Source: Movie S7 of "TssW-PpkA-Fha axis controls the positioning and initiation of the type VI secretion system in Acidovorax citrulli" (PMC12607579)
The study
The authors ask how accessory proteins affect where and when the T6SS, a contractile, spear-like weapon, is built in the bacterium Acidovorax citrulli AAC00-1. They delete or overexpress such proteins and film the cells live.

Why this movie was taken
It is one of a set in which cells carry plasmids for extra accessory proteins; here PpkA (a kinase) and Fha (a forkhead-associated domain protein) are expressed together in the otherwise parental strain. Companion movies show empty plasmid, Fha alone, PpkA alone, and PpkA with TssW. Chromosomal fusions mark the T6SS: sfGFP_TssL (green, membrane complex) and TssB_mCherry2 (red, contractile sheath). Cells lie on an agarose pad under a wide-field microscope with a 100x objective. Four panels show the same field, by appearance, left to right: green and red merged, phase contrast with green, green alone, red alone. 31 frames, 10 s apart, 0 to 300 s (clock at top right). No scale bar is visible; the field is probably about 33 µm wide, as in the related figure.

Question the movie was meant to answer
When PpkA and Fha are expressed together, do TssL and TssB foci form, how many, where in the cell, and how do they change over time?

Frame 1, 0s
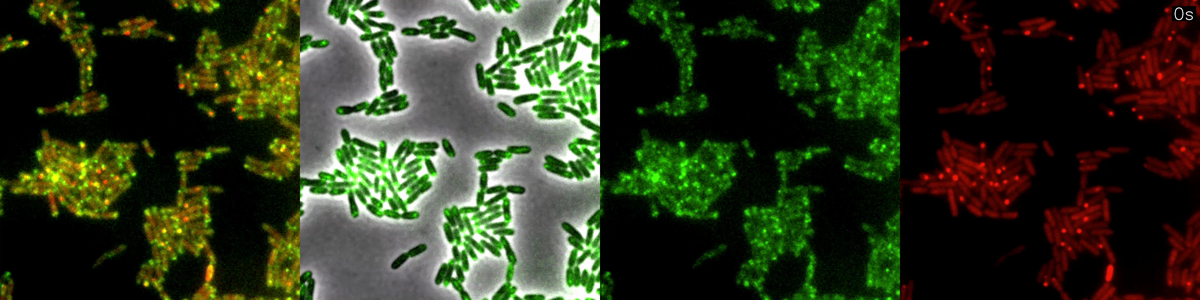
Acidovorax citrulli cells lie here in crowded groups, each carrying parts of the T6SS, a contractile weapon. In T6SSs studied elsewhere, a membrane complex including TssL anchors a baseplate, from which TssB and TssC polymerise into a long sheath around an Hcp tube. The sheath contracts within milliseconds, driving the tube and its spike outward, and ClpV then recycles the subunits. In Pseudomonas aeruginosa, the kinase PpkA phosphorylates Fha to promote assembly; whether extra PpkA and Fha act that way here is what the movie can help test.

At this moment TssL is gathered into many small foci, often several per cell, at the envelope and poles, over a weaker general signal. TssB is mostly dispersed through the cytoplasm as an unassembled pool, with compact bright foci in only a minority of cells, usually one each. So membrane complexes probably outnumber sheath assemblies. Some TssB foci coincide with TssL, as expected for sheath on a membrane base; others show little TssL, perhaps because the base is dim or out of focus. Most TssB foci are dots, which could be short, end-on or contracted sheaths, or aggregates. A lone dividing pair is dim in both markers, so expression varies. One frame cannot show whether any focus is active; turnover will.

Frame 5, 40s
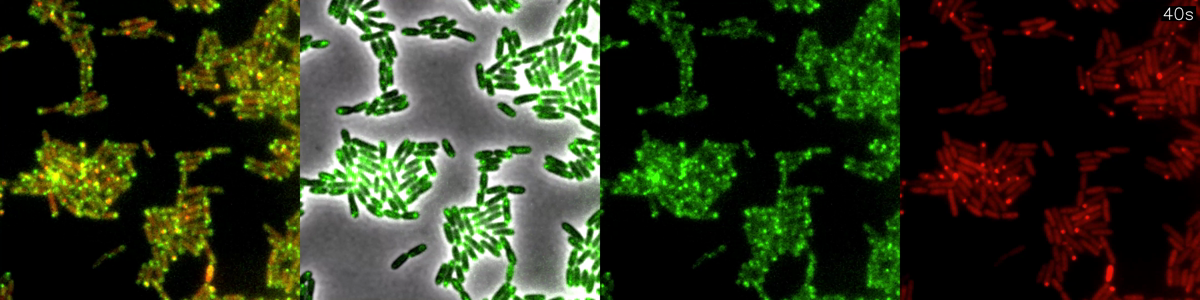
The membrane side of the T6SS stays put while the sheath side is already turning over. The brighter TssL foci, such as those at the poles of cells on the cluster edges, keep their positions through all 40 s. This fits membrane complexes anchored in the envelope that outlast single firing cycles, as described in other T6SSs, although persistence alone does not show that they are functional.

Many TssB foci also persist, but some are lost and others built. At the pole of the cell at the far upper left, a bright TssB focus disperses by 20 s and its cytoplasmic signal rises by about 40%, while TssL stays at the pole. This is what release of sheath subunits into the pool should look like, and ClpV would be the expected cause. Foci along the lower edge of the upper right-hand group also weaken. In contrast, a cell on the lower edge of the group below and to the right of the central one has no focus at 20 s, then gains one that is bright by 30–40 s. Bleaching is slight and cannot explain these opposite changes.

No extension of a long sheath across a cell is visible, and with 10 s between frames a contraction itself would be missed. The long-lived dots could be stalled or slowly recycled sheaths, or aggregates.

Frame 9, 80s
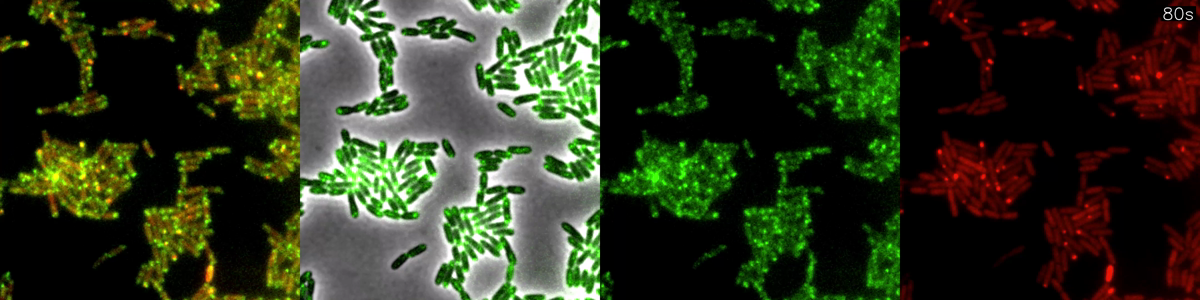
TssB is being rebuilt in some cells while it is lost from others. At the far upper left pole, bare of a clear focus at 20–40 s, TssB gathers again from 50 s and is bright by 60 s. As it does, the cell's dispersed TssB falls by roughly 40%, so the new assembly is drawn from the cytoplasmic pool and uses a large share of it. TssL at that pole does not change, which suggests that a surviving membrane complex, or a close neighbour, was used again.

At the outer pole of a cell on the left edge of the large central group, a focus absent at 40 s appears by 50 s, brightens over the next 10 to 20 s, and then persists. In the vertical chain above, a second TssB focus appears beside an existing one by 50 s and later brightens and lengthens slightly, while a nearby spot fades. These are probably short sheaths, although aggregation or movement into focus could look similar.

Other foci within the central group weaken during the same interval. Opposite changes in nearby cells make bleaching or a field-wide focus shift an insufficient explanation, though contraction and ClpV recycling remain inferred. Without the control movies, this activity cannot be credited to PpkA and Fha.

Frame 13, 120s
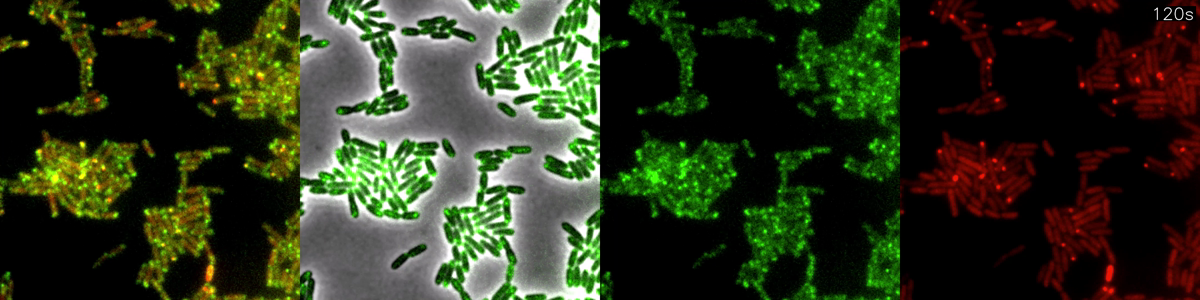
New TssB assemblies keep forming in individual cells while others are dismantled, so sheath turnover is local and unsynchronised. In the small group below the vertical chain, a cell without a focus at 80 s gains one by 90 s, which is bright by 100 s and then stays. A focus in the upper right part of the central group follows the same course, suggesting recruitment within 10 to 20 s, then a plateau. By 120 s another focus appears near the lower end of the chain.

Two small foci on the left of the central group fade out instead, one by 100 s and the other by about 120–130 s, which fits ClpV-driven disassembly. In the chain, the slightly elongated focus becomes compact between 80 and 90 s and stays bright. This could be sheath contraction, but tilting is also possible at this resolution. The focus just below it fades gradually over the same 40 s. The largest dot in the left part of the central group barely changes, so some assemblies may be stalled or aggregated. The brighter TssL foci mostly hold position, again the more stable partner.

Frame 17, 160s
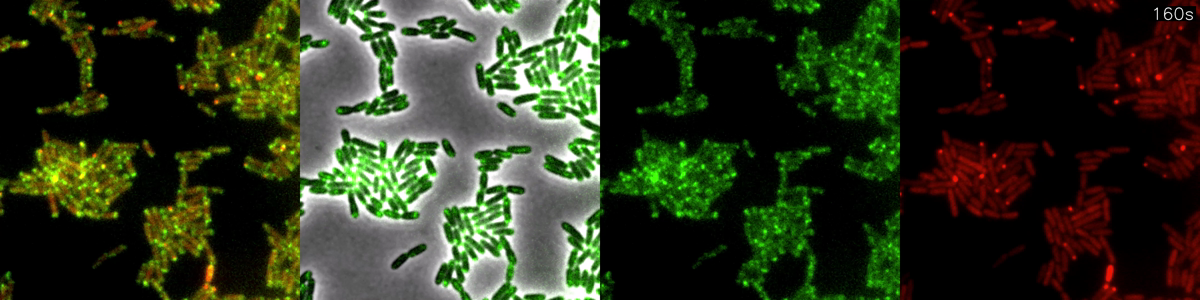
Individual cells are still building and dismantling TssB assemblies on their own schedules. The clearest loss is again at the pole of the cell at the far upper left: its TssB focus shrinks from 130 s, is faint by 140 s and is gone by 150–160 s. The cell's dispersed TssB rises by about half as the focus goes, so the subunits return to the cytoplasm and are neither bleached nor lost. TssL remains at that pole, as expected if ClpV strips away a spent sheath while its membrane base survives. Contraction itself is not resolved.

In the vertical chain, the focus near the lower end brightens until about 140–150 s, consistent with TssB recruitment, while the small spot beside the upper focus fades. In the small horizontal group to the right, the outermost cell pole had nearly lost its TssB focus by 120–130 s and regains a bright one by 150–160 s, with TssL present throughout. That is a second site where sheath is probably rebuilt on a standing base.

Two large dots in the central group barely change, so some may be stalled sheaths or aggregates, but a third, on the group's lower right, which had been steady for two minutes, now dims markedly. A long plateau therefore does not prove that an assembly is dead.

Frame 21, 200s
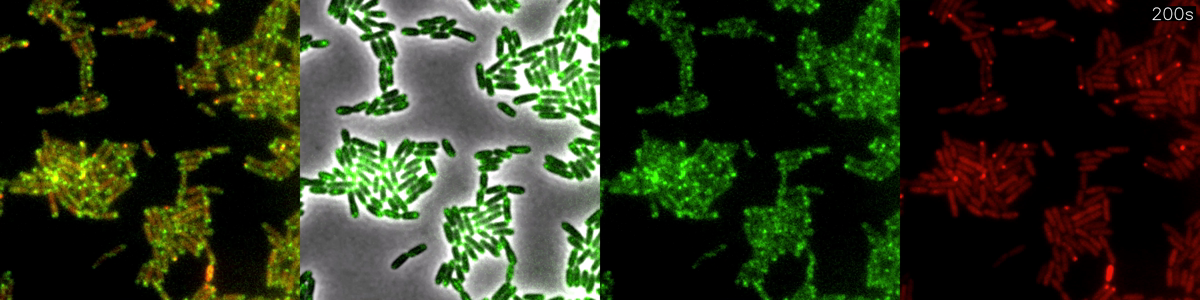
A TssB assembly has been rebuilt, not for the first time, at a pole that had just lost one. At the far upper left cell pole, bare of a focus at 160 s, TssB reappears by 170 s, is bright by 180 s and stays so at 200 s. The cell's dispersed TssB drops by about 40% as the focus forms, so one assembly again takes up a large part of the pool. TssL remains at that pole throughout. By 190–200 s the TssB focus sits a few tenths of a micrometre from the TssL peak, so either the same membrane complex or a close neighbour could be serving as the base. In P. aeruginosa, several rounds of baseplate assembly at one location are typical (PMC6657622).

On the upper left edge of the central group, the polar focus that formed around 50 s dims from 180 s and has almost gone by 200 s. Its life of a little over two minutes shows that a long plateau need not mean permanent stalling; in P. aeruginosa a full TssB cycle takes about 144 s (PMC6657622). On the group's upper right edge a new TssB focus forms by 180–200 s. The upper focus in the vertical chain weakens, while the lower one persists. These slow fades fit gradual ClpV disassembly, but contraction remains unseen. A faint focus in the group below the chain at 200 s needs confirmation.

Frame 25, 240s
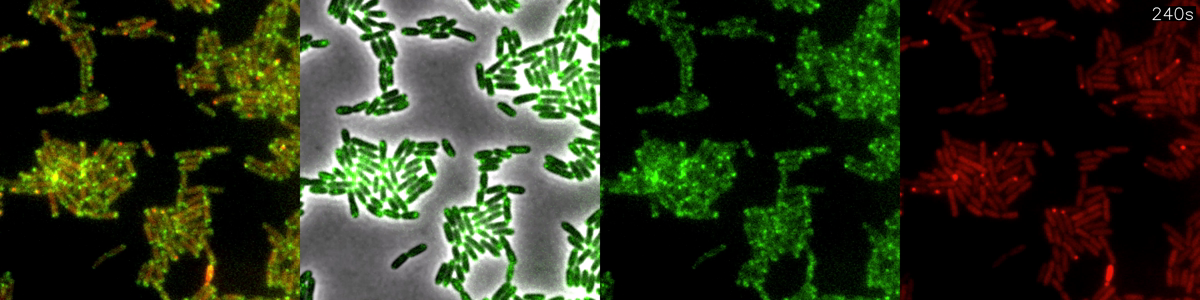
TssL complexes stay in place while TssB assembly continues in individual cells. Most bright TssL foci in the large central group and its neighbour to the lower right keep the same arrangement through all 40 s, with only small brightness fluctuations, which supports long-lived envelope platforms.

At the left tip of the central group, two end-to-end cells that lacked foci at 200 s each build one, by 210 s and 220 s, and their dispersed TssB visibly dims as they do. These cells lie several micrometres from the polar focus lost by 200 s, so they are separate sites. New TssB foci also form near the top of the vertical chain and on the right of the central group by 240 s. The focus rebuilt at the far upper left pole persists, now for about 70 s, so it is not a brief flicker. Lower in the chain, the upper focus weakens further and the lower one is gone by 240 s, consistent with disassembly.

In the upper right group, a cell with a TssB focus at each end loses signal from its large, long-standing focus while TssB between the two foci rises. The added signal fills the cell's width, so it is probably released subunits and not a sheath spanning the cell.

One cell near the bottom is filled with exceptionally strong TssB signal throughout. This probably reflects excess or aggregated protein, or a damaged cell, and should not be counted as a sheath.

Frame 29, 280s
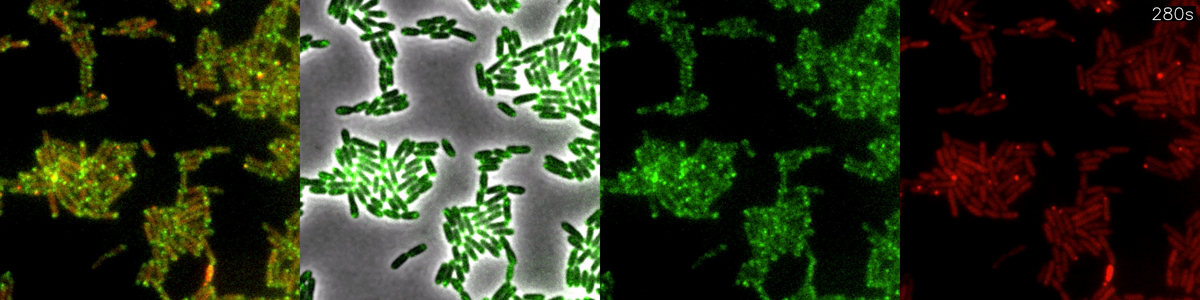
A cell in the upper right group takes its released TssB back into a focus, so the pool and the assembly exchange subunits within tens of seconds. At 240 s its large focus is at its weakest and TssB lies along the cell between two end foci. By 250 s a new bright dot appears about half a micrometre from the remnant, and by 260–270 s the two have become one compact, bright focus. Meanwhile the signal along the cell falls by about 30%, the cell's total TssB changes by only a few per cent, and the focus at the other end stays. The signal at 240 s was as wide as the cell, so this fits recruitment from the pool onto a neighbouring base better than contraction of a rod, which in Vibrio cholerae takes under 2 ms and leaves a sheath about half as long (PMC5511345). Firing is therefore still not directly seen.

On the right of the central group, the focus that began at 240 s becomes one of the brightest in the field by 260 s. In the small group below the vertical chain, the end-positioned focus present since about 90 s brightens again from 260 s to 280 s, consistent with recruitment. The two foci at the left tip of the central group remain, one somewhat dimmer. At the far upper left pole TssB weakens by 280 s as that cell's dispersed signal rises. Bright TssL foci mostly hold position, so the envelope platforms outlast these changes.

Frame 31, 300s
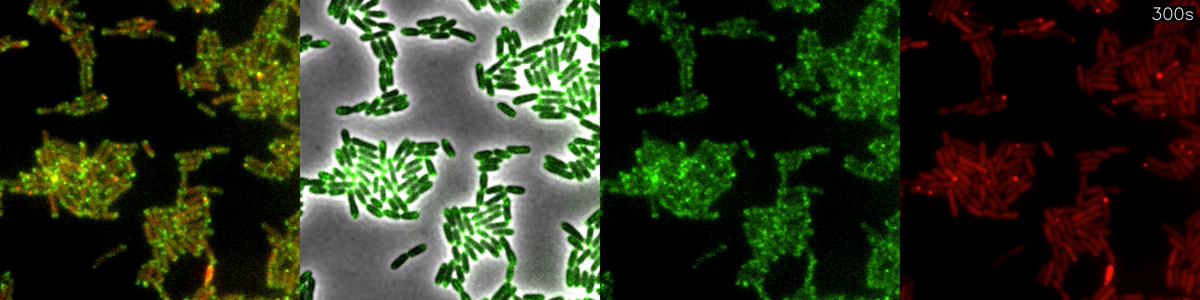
Cells are still starting new TssB assemblies as the movie ends, so the cytoplasmic TssB pool is not exhausted after five minutes. At the upper right edge of the group below and to the right of the central one, a TssB focus barely visible at 280 s is bright by 290 s and remains so at 300 s. TssL signal lies close by, as expected if sheath is being recruited onto an envelope-bound base, although crowding prevents a firm match.

The far upper left pole has by now lost its TssB focus again, with its dispersed signal back at a high level and TssL still in place. It has thus lost a focus three times and rebuilt one twice in five minutes. Foci in the left part of the central group and the large dot rebuilt in the upper right group persist.

Overall, TssL marks many stable sites per cell, while TssB builds and leaves only a few at a time, often near cell ends. Where an isolated cell can be followed, one assembly takes up a large part of its TssB, so initiation and the free pool, more than membrane complex number, probably limit sheath building. In the companion movies, cells with Fha alone show almost no TssB foci, whereas cells with PpkA alone or empty plasmid show many. The intermediate activity here suggests that PpkA partly offsets an inhibitory effect of extra Fha, though each condition is one field.

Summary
In the T6SS, a membrane complex containing TssL anchors a TssB/TssC sheath. In other bacteria the sheath contracts to drive out a spike, and ClpV recycles its subunits. Here TssL forms many envelope foci per cell, and the brighter ones hold position from 0 to 300 s. TssB stays largely dispersed, with foci in only a minority of cells, and these turn over without synchrony: new foci brighten within about 10–20 s, then plateau, often for one to three minutes, and fade. The clearest case is the far upper left pole, where TssB is lost by 20–40 s, rebuilt by 60 s, lost by 150–160 s, rebuilt by 180 s and lost again by 290–300 s, while TssL remains. Each rebuilding lowers that cell's dispersed TssB by about 40%, and each loss restores it. A cell in the upper right group shows a similar exchange at 220–270 s. No extended sheath or contraction is resolved. TssB foci become roughly 40% fewer by 300 s, more than the modest dimming of the dispersed signal, but companion movies decline similarly.

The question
Answered descriptively. With PpkA and Fha expressed together, both foci form: TssL in most cells, often several each, and TssB in a minority, usually one each and often near a cell end. TssL is stable, while TssB appears, disappears and can reappear at a pole that kept its TssL. Relative to dispersed signal, bright TssB foci at 0 s are about half as dense here as with empty plasmid, somewhat sparser than with PpkA alone, and roughly nine times denser than with Fha alone, where TssB is almost entirely dispersed and TssL foci are also weak. TssL foci here are nearly as dense as with empty plasmid but fewer are bright. So PpkA probably offsets much, but not all, of an inhibition by extra Fha. Each condition is a single field and the measure is rough, so replicate counts per cell are needed. Exact positions remain uncertain because cells are crowded and foci are small.

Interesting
1. TssB returns repeatedly to poles that kept their TssL, twice at the far upper left pole and once at the outer pole of the small horizontal group. One membrane complex may support successive sheaths. Confidence is moderate, since neighbouring bases could share the spot. Faster super-resolution imaging, or photobleaching TssL to see whether the complex is replaced, would test this.

2. Focus and cytoplasm exchange TssB reciprocally. One assembly takes up around 40% of the dispersed signal in a well-isolated cell, so the pool may help limit cells to one or two sheaths. The reciprocity is clear, its generality is not. Raising or lowering TssB/TssC expression and counting foci would test it. One large dot in the central group never exchanges over 300 s and may be stalled or aggregated; a non-contractile TssB mutant and ClpV co-imaging would help to separate these.

3. Extra Fha alone nearly abolishes TssB foci, yet adding PpkA restores many. Unphosphorylated Fha might tie up assembly factors until PpkA modifies it or its partner. In Agrobacterium, PpkA phosphorylates TssL, which then binds Fha (PMC3953482); in P. aeruginosa and Serratia it phosphorylates Fha itself (PMC5995506). A kinase-dead PpkA and phosphosite mutants of Fha and TssL would distinguish these. The mechanism is a guess.

